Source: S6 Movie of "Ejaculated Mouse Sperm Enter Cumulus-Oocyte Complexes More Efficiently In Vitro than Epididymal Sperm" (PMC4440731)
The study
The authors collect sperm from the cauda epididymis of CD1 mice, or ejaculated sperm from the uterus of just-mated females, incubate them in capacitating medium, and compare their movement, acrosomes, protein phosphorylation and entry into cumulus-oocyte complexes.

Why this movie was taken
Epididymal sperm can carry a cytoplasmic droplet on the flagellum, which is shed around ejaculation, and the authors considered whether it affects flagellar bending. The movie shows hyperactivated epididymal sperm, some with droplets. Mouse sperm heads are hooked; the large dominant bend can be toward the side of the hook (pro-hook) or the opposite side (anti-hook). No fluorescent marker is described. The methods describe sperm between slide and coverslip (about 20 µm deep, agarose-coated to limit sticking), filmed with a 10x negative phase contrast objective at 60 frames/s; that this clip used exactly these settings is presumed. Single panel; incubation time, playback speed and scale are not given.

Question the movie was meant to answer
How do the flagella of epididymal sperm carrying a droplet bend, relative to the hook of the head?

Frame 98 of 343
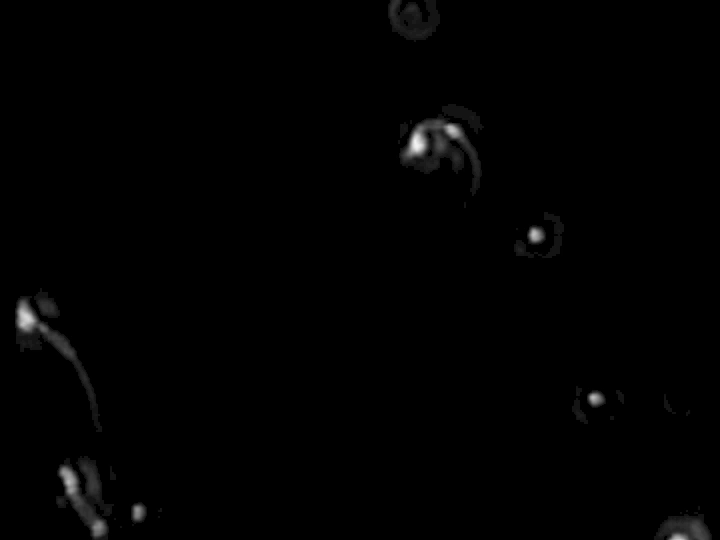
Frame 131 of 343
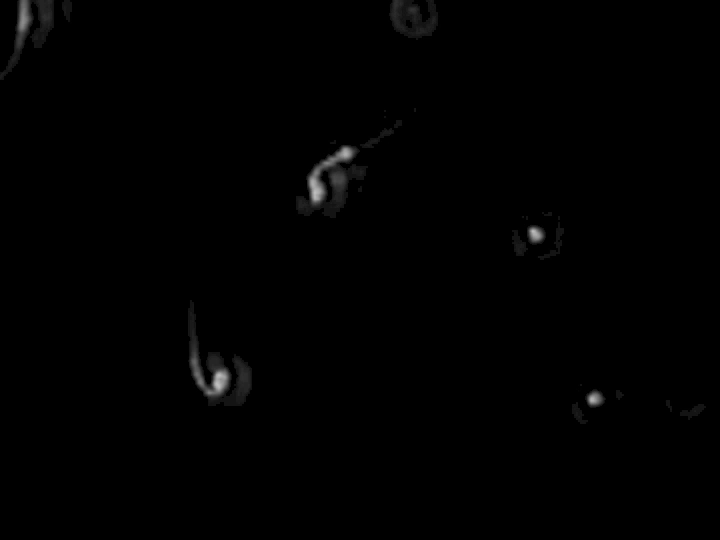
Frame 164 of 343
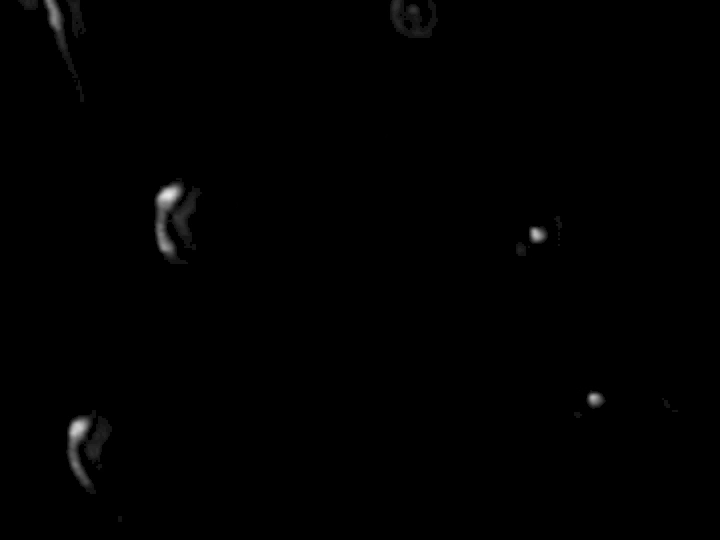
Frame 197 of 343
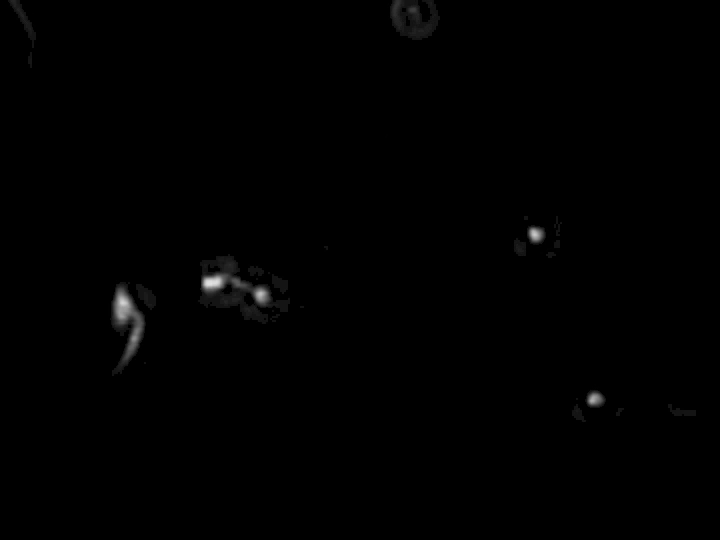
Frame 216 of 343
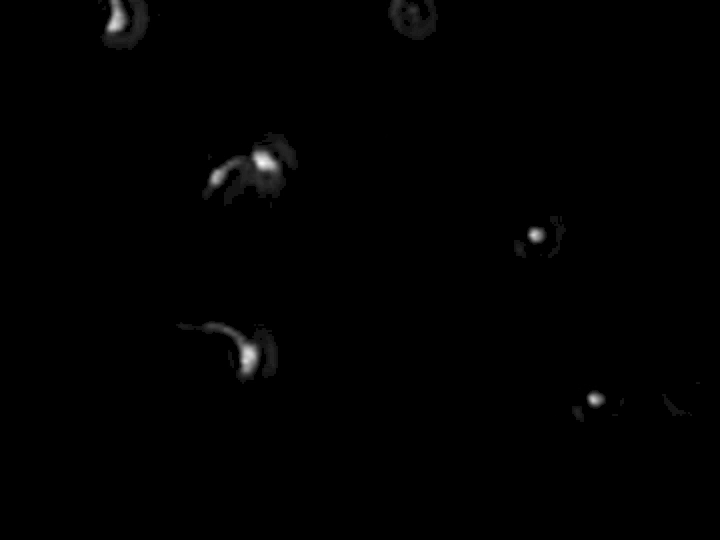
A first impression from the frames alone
A droplet carrier reverses its turning direction while its dominant bend stays on the same side. The notes say this cell circles one way throughout. The sampled frames show two phases. In frames 98-137 the cell moves left, then down-left, and its tail swings from lower right through right to upper right, so it turns gently counterclockwise. From about 144-159 it enters a tight clockwise loop: the head points left (159), up (164), right (174), down (181-188), left (196) and up (210). The loop is only about two midpiece lengths across and takes roughly 40-45 frames. The deep bends keep the same sense, clockwise from head to tail, in 98, 131, 137, 181, 210 and 218. A completed roll should reverse both circling and apparent bend side, so a roll does not explain this easily. Inference: the turn may be set by the relative depth or timing of the return stroke, by principal-piece curvature, or by the cell reaching a surface, and not simply by which side dominates.

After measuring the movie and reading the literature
A sperm reverses its turn without switching bend
A mouse sperm carrying a droplet changed from gentle anticlockwise to tight clockwise turning while its deepest bends stayed on the same side, although its beat became less one-sided on average, which may explain only part of the change.

A hyperactivated mouse sperm bends its tail more deeply to one side, and that imbalance is usually taken to set the way it circles. The first reader saw a droplet carrier reverse its turn while its deep bends stayed put. Frame-by-frame tracing confirms it: anticlockwise at +3.7±0.7 degrees per file frame in 94-125, little turning in 125-150, then clockwise loops at -8.4±0.3 in 160-219. Axis and path agree, after repeats and the cross-fade were handled. A second carrier, B, clearly does the same; C does so weakly and A only turns clockwise. That is 2 of 4 traced carriers.

The deep bends keep their side, but the beat changed. In the focal cell they became shallower, opposite bends grew, and midpiece bend without the head fell from +19±6 to +3±4. So the peaks stayed on one side while the average bias largely faded.

Does the average explain the turn? Only partly. Against it: within the focal cell mean bend is the same in 125-160 and 160-219, while turning speeds up more than fivefold; in B the fall in mean bend is not significant although turning reverses; and turning is fastest when midpiece bend is about zero. For it: over 15 windows in four carriers rotation rises with mean bend (rho 0.63; 0.71 for midpiece core), and this survives removal of cell averages (r 0.73, permutation p 0.004). An early hint that the return bend mattered more than the deep bend did not hold within cells.

Seen: reversal, unchanged deep-bend side, a less one-sided beat, and an association. Untested: cause. Some other clockwise bias is needed, and stroke timing, distal tail, surface contact or head tilt are all open. The film has 3-5 samples per beat, no depth, a faint tail and an unreadable hook. A roll alone does not fit; a roll with a hook-side switch is not excluded.

The source paper describes switching of bend side and uses this film only to show carriers can bend pro-hook; no figure shows circling. The nearest study found circling direction fixed by head side in over 50 mouse sperm, reversing on rolling. Work on tethered human sperm shows turning can depend on timing rather than mean curvature. What is left as new is reversal without mirrored deep bends in two cells. The other movies opened could not test it.

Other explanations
1. Unequal timing of the two strokes (second harmonic) sets the turn. FOR: steers tethered human sperm, where mean curvature correlates weakly (PMC5680276); would fit (a) and (b). AGAINST: no measurement here; 3-5 samples per beat are too few, and skew of bend is small in the focal cell and B. About 0.2.

2. Principal-piece curvature changes sign. FOR: distal angle +24 to -6 in the focal cell. AGAINST: rho 0.19 over windows; negative in B and C in both phases; tail mostly below display threshold. About 0.15.

3. Arrival at, or tilt against, a surface. FOR: head outline varies; would explain unchanged bend with changed turning. AGAINST: no depth data either way. About 0.1.

4. A roll. A single complete roll mirrors both apparent bend side and circling; the bend side did not change, so a roll alone does not fit. A roll plus a real pro-hook/anti-hook switch would restore the apparent bend side and, if turning follows bend, the circling too, so it does not fit easily; with head-fixed circling (PMC4354980) it would fit. The hook is unreadable, so it stays open. About 0.08.

5. Artefact (repeats, cross-fade, aliasing, identity swap). Repeats removed, axis and path agree; B, sampled at nearly every file frame, gives a similar beat rate. About 0.02.

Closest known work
Nearest: PMC4354980 (opened). Free mouse sperm that do not roll circle in a direction fixed by head side, without exception in >50 cells; rare rolls reverse circling; asymmetry is proposed to set the radius, and bull sperm path curvature is cited as following mean flagellar curvature. Same: one mouse sperm reversing its circling. Left as new: reversal with the deep bends on the same side (2 of 4 carriers).
PMC5680276 (opened): tethered human sperm turn by second harmonic; mean curvature correlates weakly (R 0.13±0.65). Same: turning not read from simple bend side. Differs: tethered human cells.
PMC3854790 (opened): capacitated wild-type mouse sperm switch pro-/anti-hook, with an asymmetry index. In the passages read, not tied to circling.
PMC11809349 (opened): simulations; direction depends on asymmetry and out-of-plane beat.
PMC8249298 (abstract only): planar asymmetric beat gives a circular path.

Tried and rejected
First automatic tracing mixed in halos and swapped head and droplet; replaced by seeded paths. First tracks of B and C jumped to halos, and A swapped onto C after 290; B and C redone with a stricter ridge test, B cut at 324 before it jumped to C, A limited to 246-288. Hook side could not be read. S5/S4 bend signs rejected as unreliable. The idea that the return bend matters more than the deep bend (rho 0.66 against 0.37) did not hold within cells (r 0.59 against 0.69) and is dropped. Mean bend as the full explanation was dropped after a check.

